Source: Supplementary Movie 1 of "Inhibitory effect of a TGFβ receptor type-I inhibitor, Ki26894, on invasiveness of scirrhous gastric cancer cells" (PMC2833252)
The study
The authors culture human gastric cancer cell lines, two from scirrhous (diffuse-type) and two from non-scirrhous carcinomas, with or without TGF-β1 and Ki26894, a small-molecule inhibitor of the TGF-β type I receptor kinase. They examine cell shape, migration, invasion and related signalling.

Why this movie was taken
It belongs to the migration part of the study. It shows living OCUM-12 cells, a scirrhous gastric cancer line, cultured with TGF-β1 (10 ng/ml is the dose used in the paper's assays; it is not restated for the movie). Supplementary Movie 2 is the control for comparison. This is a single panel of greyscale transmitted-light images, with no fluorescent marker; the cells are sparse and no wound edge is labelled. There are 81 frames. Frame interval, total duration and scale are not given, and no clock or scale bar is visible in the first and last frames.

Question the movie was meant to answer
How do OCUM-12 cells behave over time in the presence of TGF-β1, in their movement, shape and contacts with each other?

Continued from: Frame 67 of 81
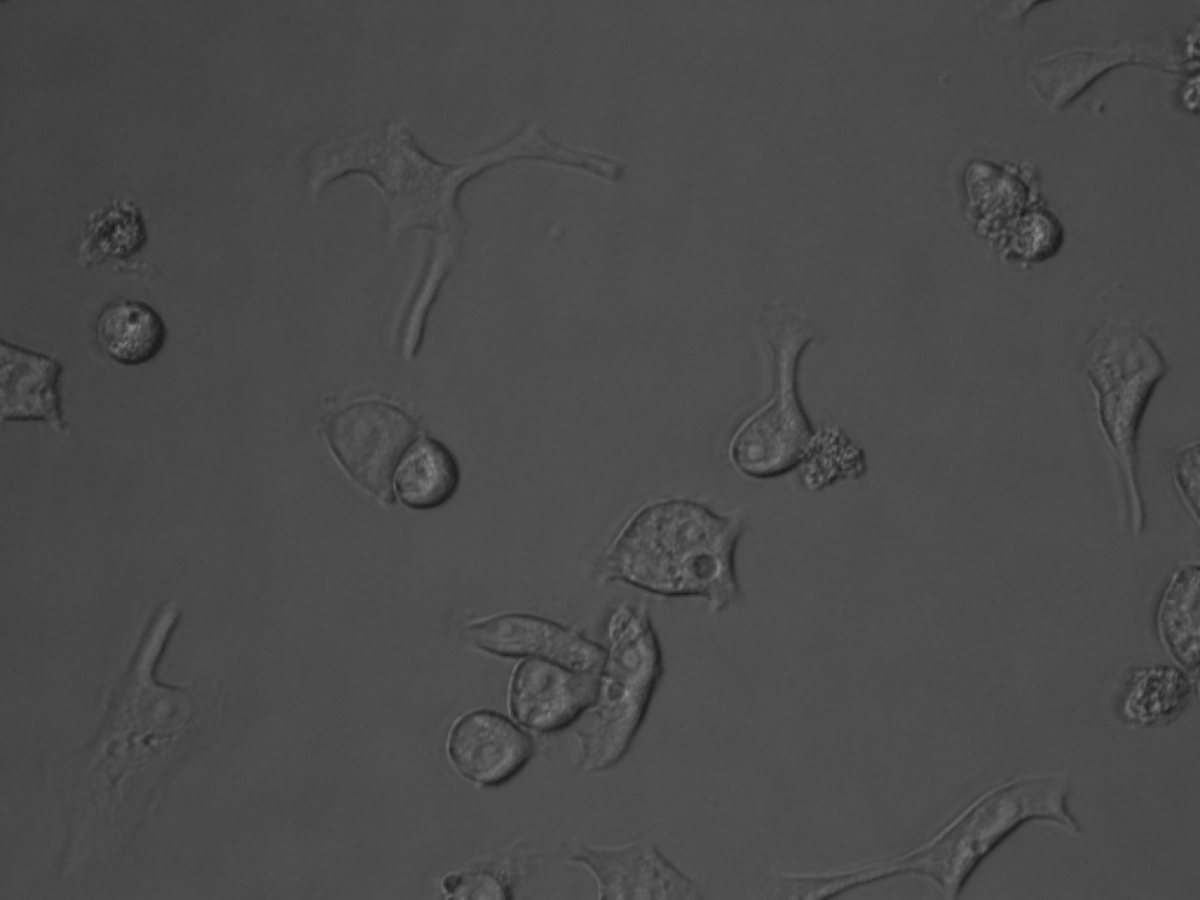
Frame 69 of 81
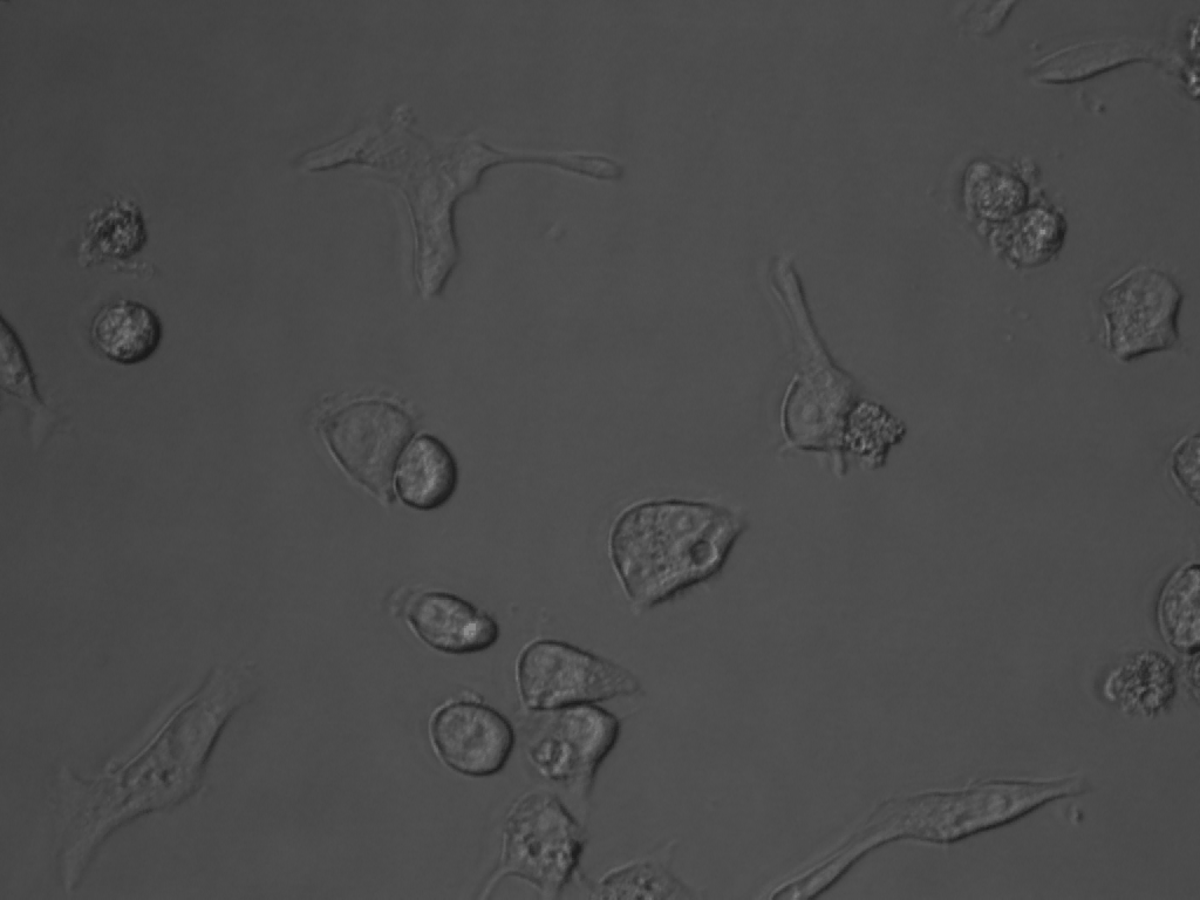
The central group is dispersing again, and its members contracted over one frame. The reversed cell first stretched a narrow rear process across the mobile cell, then pulled it in to a short knob and moved off as a compact oval. As before, slow stretching ended in fast recoil, probably when a rear contact failed under myosin tension. The old partner became a teardrop, the mobile cell shortened beneath it but kept contact, and the lower cell tapered, separated and rerounded. The granular body crossed to the mobile cell's far flank; which cell now carries it is unclear.

The follower's former partner, now solitary and approaching the dying leader, also absorbed a long tail within a frame and became compact, so rapid retraction is not limited to crowded cells.

The cargo-bearing cell respread. Its flared tip narrowed and advanced, so I was probably wrong to call it simply anchored. The multi-armed cell shortened one arm as the others held, again suggesting that adhesions release arm by arm. The dying leader has not respread, and the straight-boundary pair held.

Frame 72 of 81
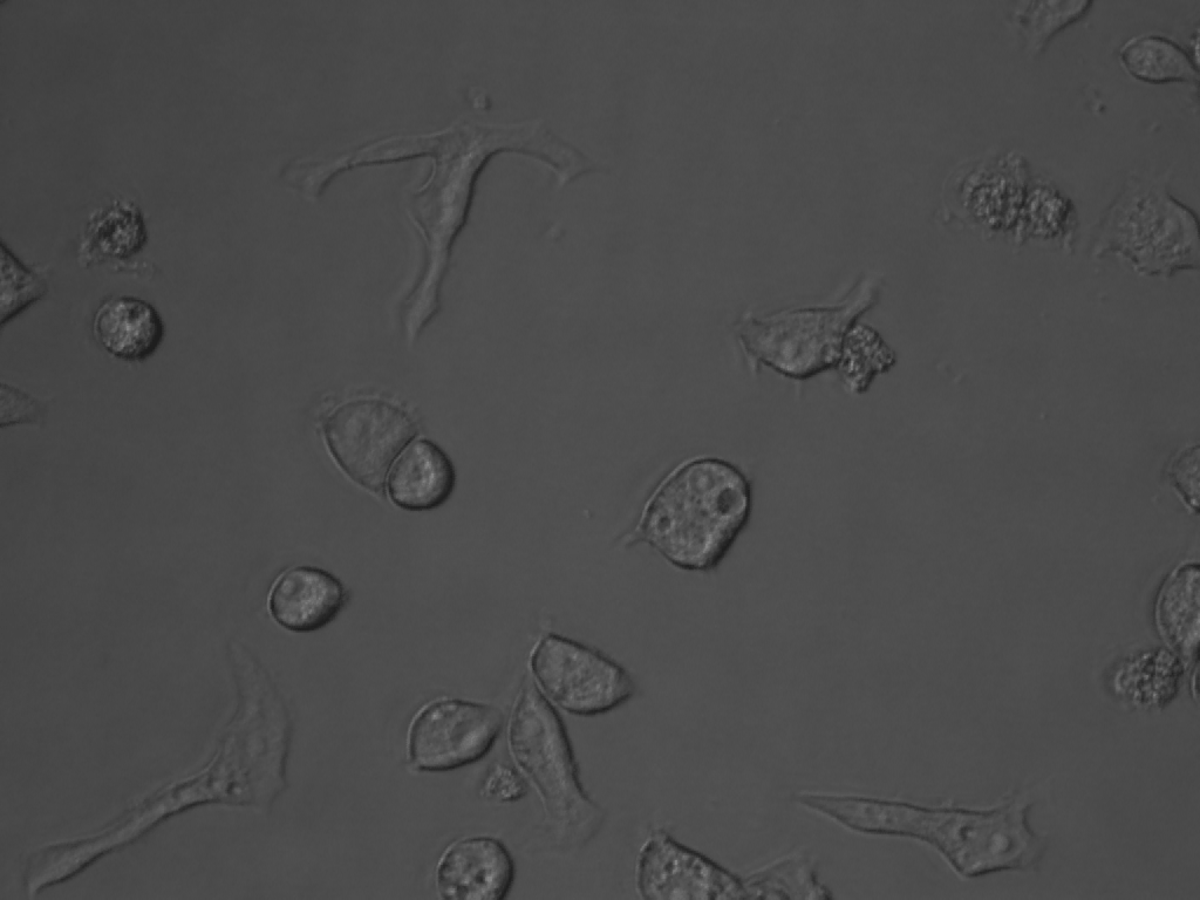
The reversed cell is now alone and migrating compactly. Its rear knob became a point, then a small tuft, and was absorbed as the cell moved steadily away and became almost round. Its travel was more persistent than most here, and probably needs only limited adhesion.

The mobile cell flattened and became a spindle, reducing its broad contact with the old partner to one tip. The granular body now lies beside it, next to the lower cell, and could be held by either. A cell below first rounded while still tethered by fine threads, then lost them and moved off.

The cargo-bearing cell's long process collapsed to a knob within one frame. The body shifted toward that side and spread crosswise, so the process may have carried traction before its hold failed. The vacuolated cell spread, then rounded again.

The dying leader's smooth lobes turned into granular clusters within one frame, with faint pale margins around them, probably as the dead cell's membranes gave way. This strengthens the case for death. The follower's former partner reached its side and flattened broadly, so its earlier compaction was reversible. The straight-boundary pair held.

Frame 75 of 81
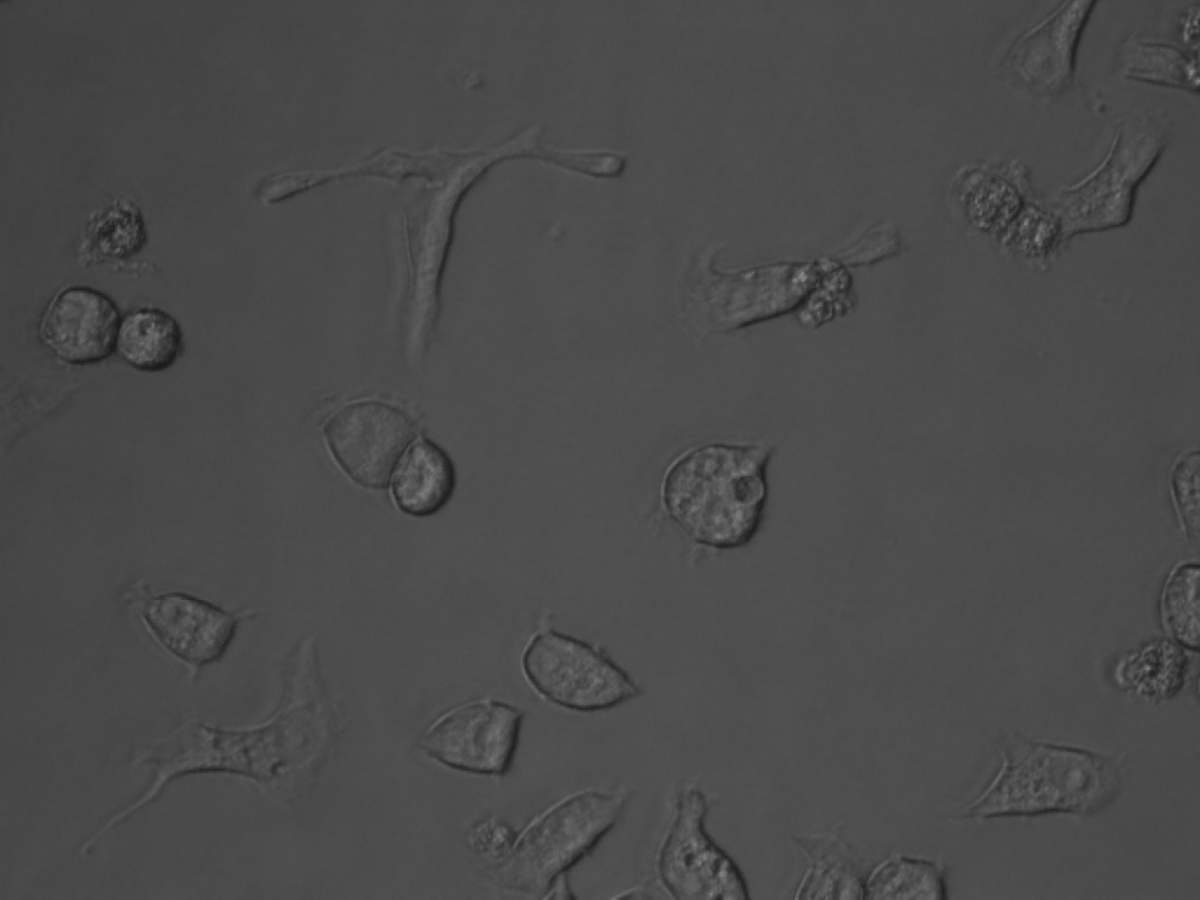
The central group has come apart. The mobile cell lost its last tip contact with the old partner, shortened within one frame, then spread and elongated as it moved off. The granular body travelled at its flank, so it was attached to this cell, not to the lower one.

The reversed cell kept travelling away. It first tapered at the rear, then put out several points, so its persistence spans rounded and angular shapes.

At the culture's far side, a spread cell crawled in over three frames, then rounded against a stationary compact cell in one. Contact may have triggered its contraction, but spontaneous adhesion loss is equally possible. The follower, solitary since its group dispersed, collapsed its long tail to a knob and absorbed it, again without neighbours.

The cargo-bearing cell stretched a lamella opposite its persisting process. The multi-armed cell's side tips crept outward, so those arms are extending, not merely anchored. The follower's former partner narrowed and touched the dying leader, which has not recovered. The straight-boundary pair held.

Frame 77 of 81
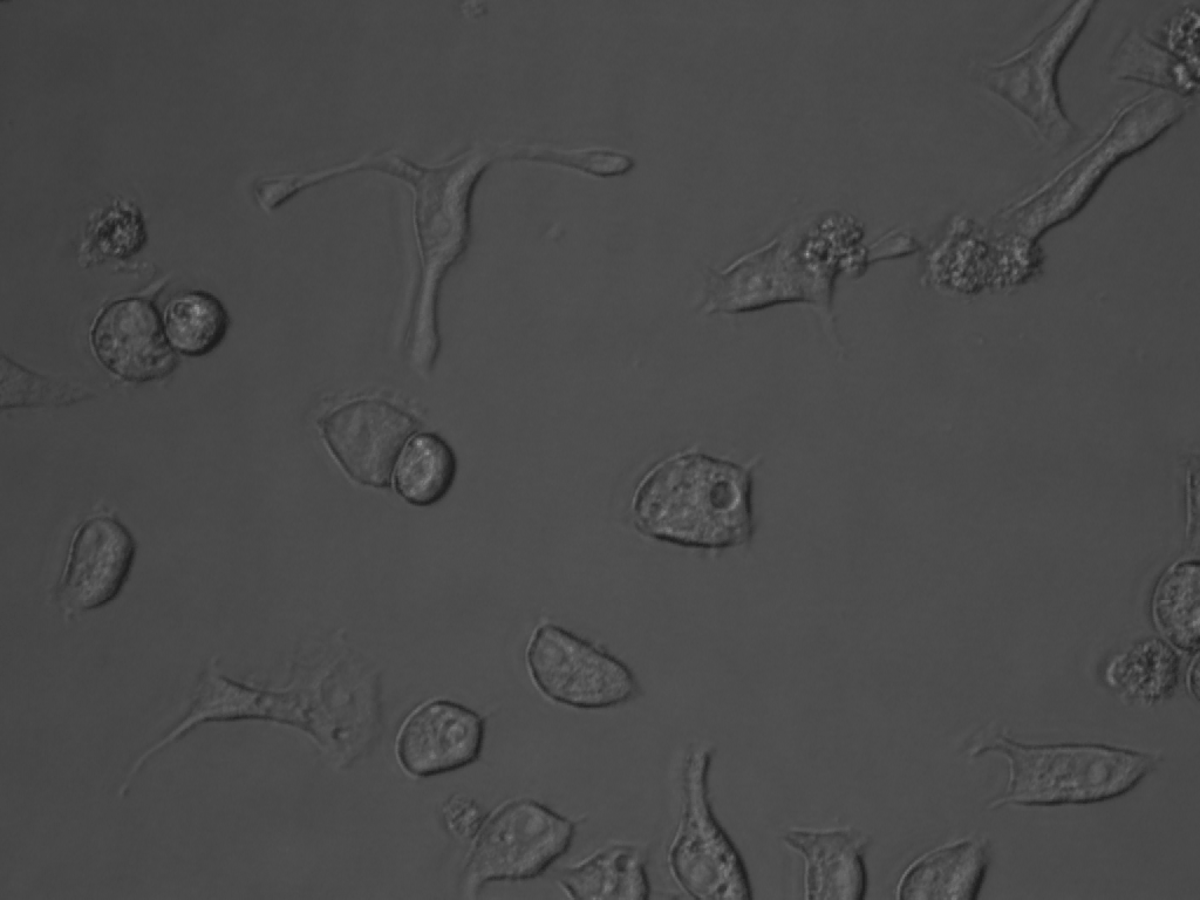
The reversed cell is still migrating alone without stretching into a spindle. It absorbed its several points, drew a single rear point into a teardrop, then took that in and became an oval lying across its line of travel. Its rear seems to release almost as fast as the body advances, consistent with limited adhesion.

The far-side pair moved together toward the culture's centre, and the larger cell became indented around its rounded neighbour. The contact therefore outlasted rounding; adhesion or pushing could explain the shared travel.

The multi-armed cell moved its body into its lower arm as its side arms thinned, while all three tips held, so body and arm movements are separable. The cell touching the dying leader stretched into a long spindle, and the granular cluster shifted with no sign of recovery, probably pushed or pulled by its neighbours.

The vacuolated cell flattened again, and the lower cell and old partner lost corners. The mobile cell shortened but kept its granular body. The straight-boundary pair held.

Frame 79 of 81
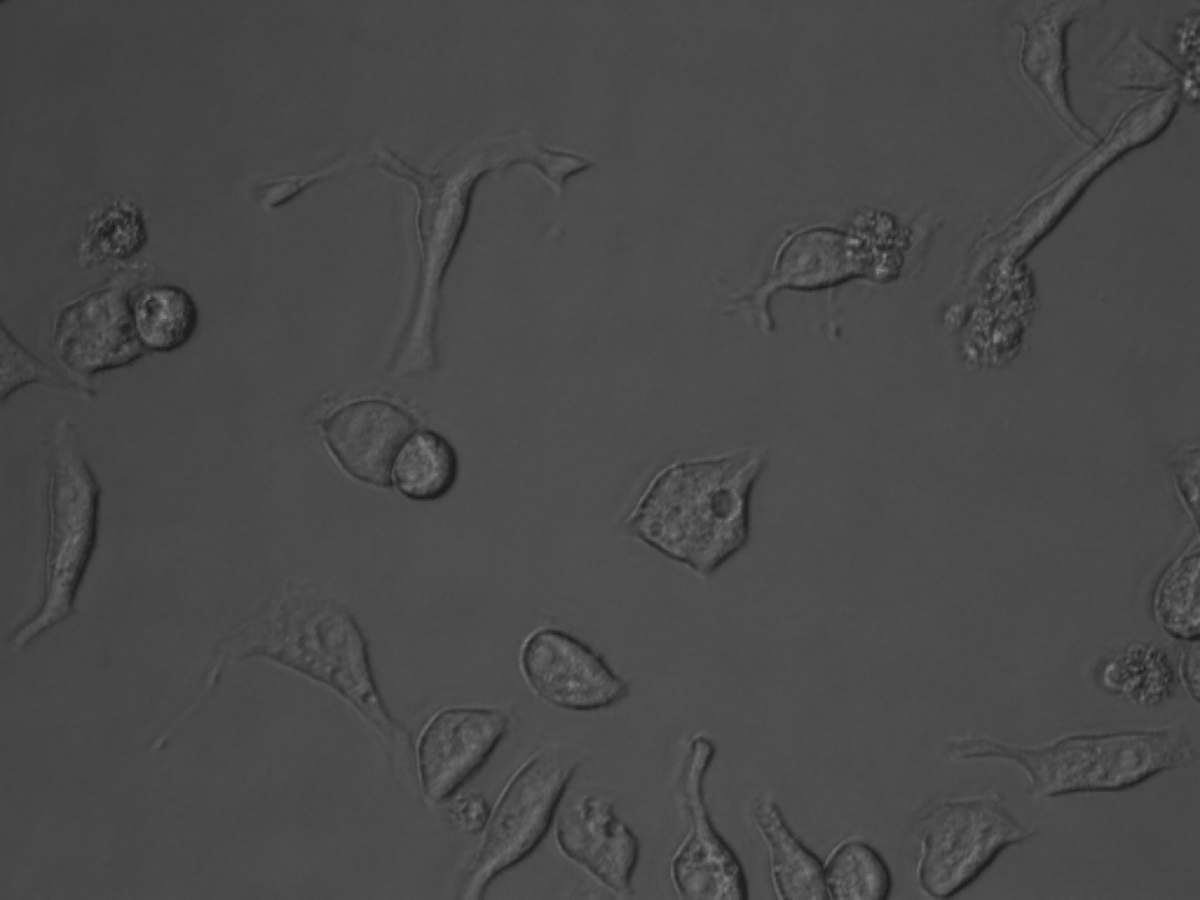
The far-side pair has reversed and is moving outward, which favours adhesion over the pushing I allowed. The larger cell flattened and advanced while its rounded neighbour followed, still pressed against it, so the spreading cell is probably towing the other.

The reversed cell stretched into a spindle across its earlier path over two frames, so its compact mode was a phase, not a fixed type of migration.

The cargo-bearing cell lost its process and contracted beside its granular body, leaving a speck where a side thread had ended. The multi-armed cell held one side tip while the other, unchanged for a frame, abruptly shortened and forked, again suggesting arm-by-arm release.

A broad, tailed cell reached the lower cell with a new process as its old tail thinned and shortened. The mobile cell became a spindle, with the granular body now between it and the lower cell. The vacuolated cell grew new points, the dying leader showed no recovery, and the straight-boundary pair held.

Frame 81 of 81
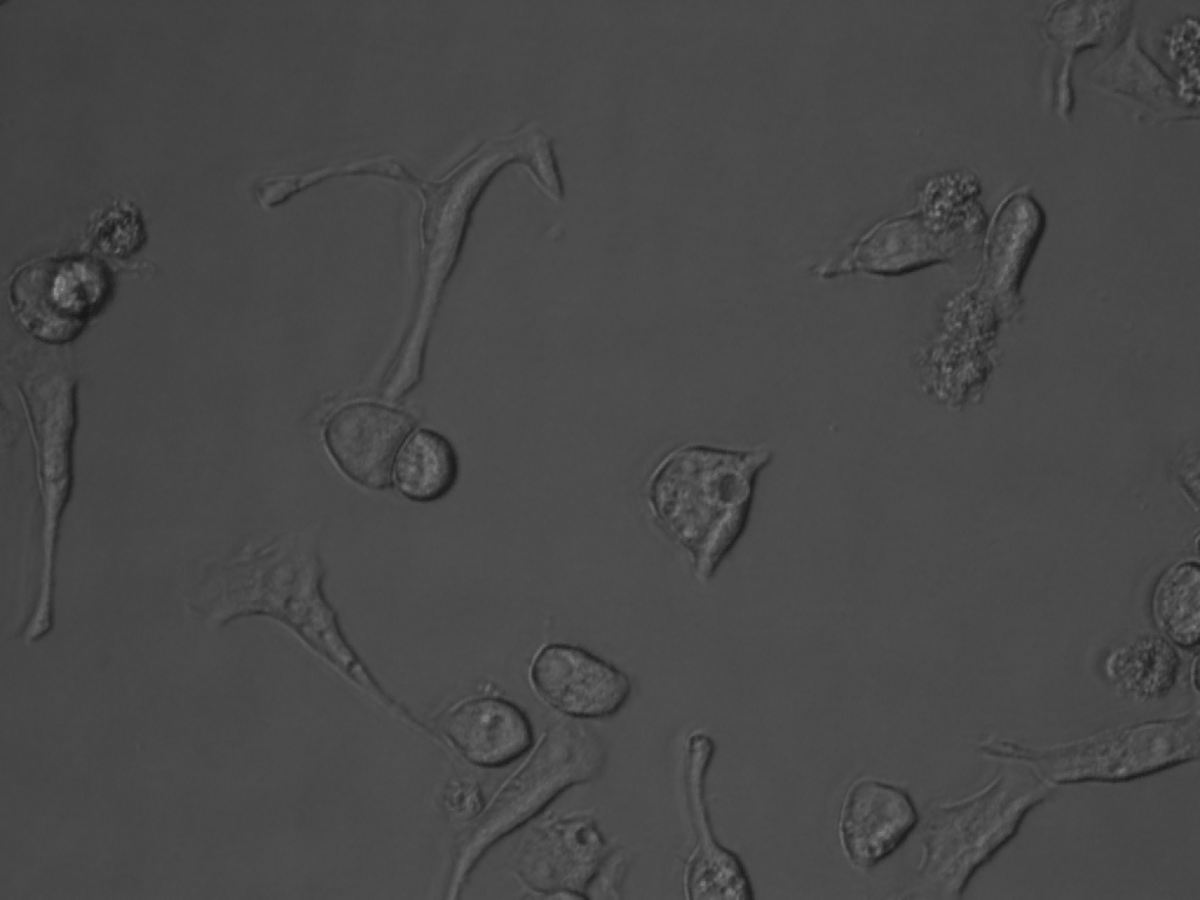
The cells end the movie still breaking contacts and making new ones. The follower's former partner, the spindle touching the dying leader, parted from a neighbour and lost its far anchorage within one frame. Its tail shortened into a rod as the granular cluster shifted away along the rod's axis, which favours pushing. The neighbour's tail recoiled too, so that link had probably been under tension.

The far-side pair kept moving outward, but the larger cell rounded and its neighbour now overlaps it, probably lying on top; adhesion outlasted the towing posture. The reversed cell advanced toward them, stretching its tail.

The broad cell absorbed its old tail and spread a lamella opposite its thinning link to the lower cell. The multi-armed cell's lower arm reached the straight-boundary pair, which held to the last frame.

Overall, motility here is stepwise and mostly poorly persistent, through stretching, failing adhesions and fast recoil, with most contacts labile and a few durable. In the control culture of Movie 2 the cells instead stay mainly compact and clustered, so the contrast supports a TGF-β1 effect, although one field of each cannot prove it.

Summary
OCUM-12 cells moved by repeatedly spreading, stretching against adhesions and shortening when a hold failed, probably through actin-driven protrusion and myosin contraction. Times are frame numbers because no interval is given; filming was probably interrupted between frames 25 and 26, so the jump there is not a speed.

The culture began mixed, with compact, paired and spread cells (frame 1). By frame 21 one broad cell had become a spindle and pulled free of its vacuolated neighbour through a thinning thread. A group of spread cells then loosened (26–36), and its leader and follower separated by slow stretching and fast recoil (46–49). Compact cells also moved, forming a chain of three by 58 that exchanged contacts and dispersed (60–75). Reversals and spells of rounding made most paths poorly persistent. The leader, probably one cell stretched into a narrow waist, collapsed into blebs at 60–62, turned granular by 70 and never respread. The multi-armed cell remodelled its arms throughout with little net travel until its lower arm reached the straight-boundary pair, which stayed joined to frame 81. No division was recognised.

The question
With TGF-β1, many cells were motile and changed reversibly between round, broad and spindle shapes. Most contacts were labile but could bear tension before failing (frames 11–21, 36–49, 55–58), and cells made new contacts as well as losing them (26, 58, 81). Behaviour varied: one pair stayed together (1, 40, 58, 69, 81), while the vacuolated cell remodelled near its starting place. This is individual, intermittent migration more than uniform scattering.

The control, Movie 2, looks very different. Its cells are mainly compact and stay in clusters, lone cells move little or join a cluster, and several divide (for example by its frames 18 and 20). The area occupied by cells overlaps itself by about 79% after ten frames there, against about 49% with TGF-β1. This supports a gain of spreading and motility and a loss of stable clustering with ligand. It agrees with another study in which OCUM-12 became spindle-shaped within 24 h of TGF-β1 (PMC3656884). The limits are one field each, unknown intervals and different starting states: the treated cells are already dispersed at frame 1, so onset was not filmed. Replicate tracks, and Ki26894 with ligand, would test dependence on the receptor kinase.

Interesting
Granular bodies travelled with living cells to the end. The one shed beside the spindle cell by frame 11 lay still until the reversed cell picked it up (55–58), and it then travelled with the mobile cell (67–77). Phosphatidylserine-exposing debris may stick to cells or begin to be engulfed. Carriage and transfer are well supported, engulfment unshown. Annexin V and a pH-sensitive debris label would distinguish surface attachment from uptake.

One pair stayed joined throughout while other contacts failed, much as pairs do in the control. These two cells may retain more E-cadherin or respond less to ligand. The durability is certain, the cause a guess. Fixing the culture after filming and staining E-cadherin and phospho-Smad2 would link adhesion to signalling, and seeding history would show whether they are sisters.

The reversed cell travelled about five cell diameters in ten frames (69–79), compact until 77, then became a spindle (79–81), suggesting switching between weakly and strongly adhesive migration. The shape change is certain, the mechanism tentative. Labelled paxillin, traction-force microscopy and Rho-kinase inhibition, with and without Ki26894, could test it.

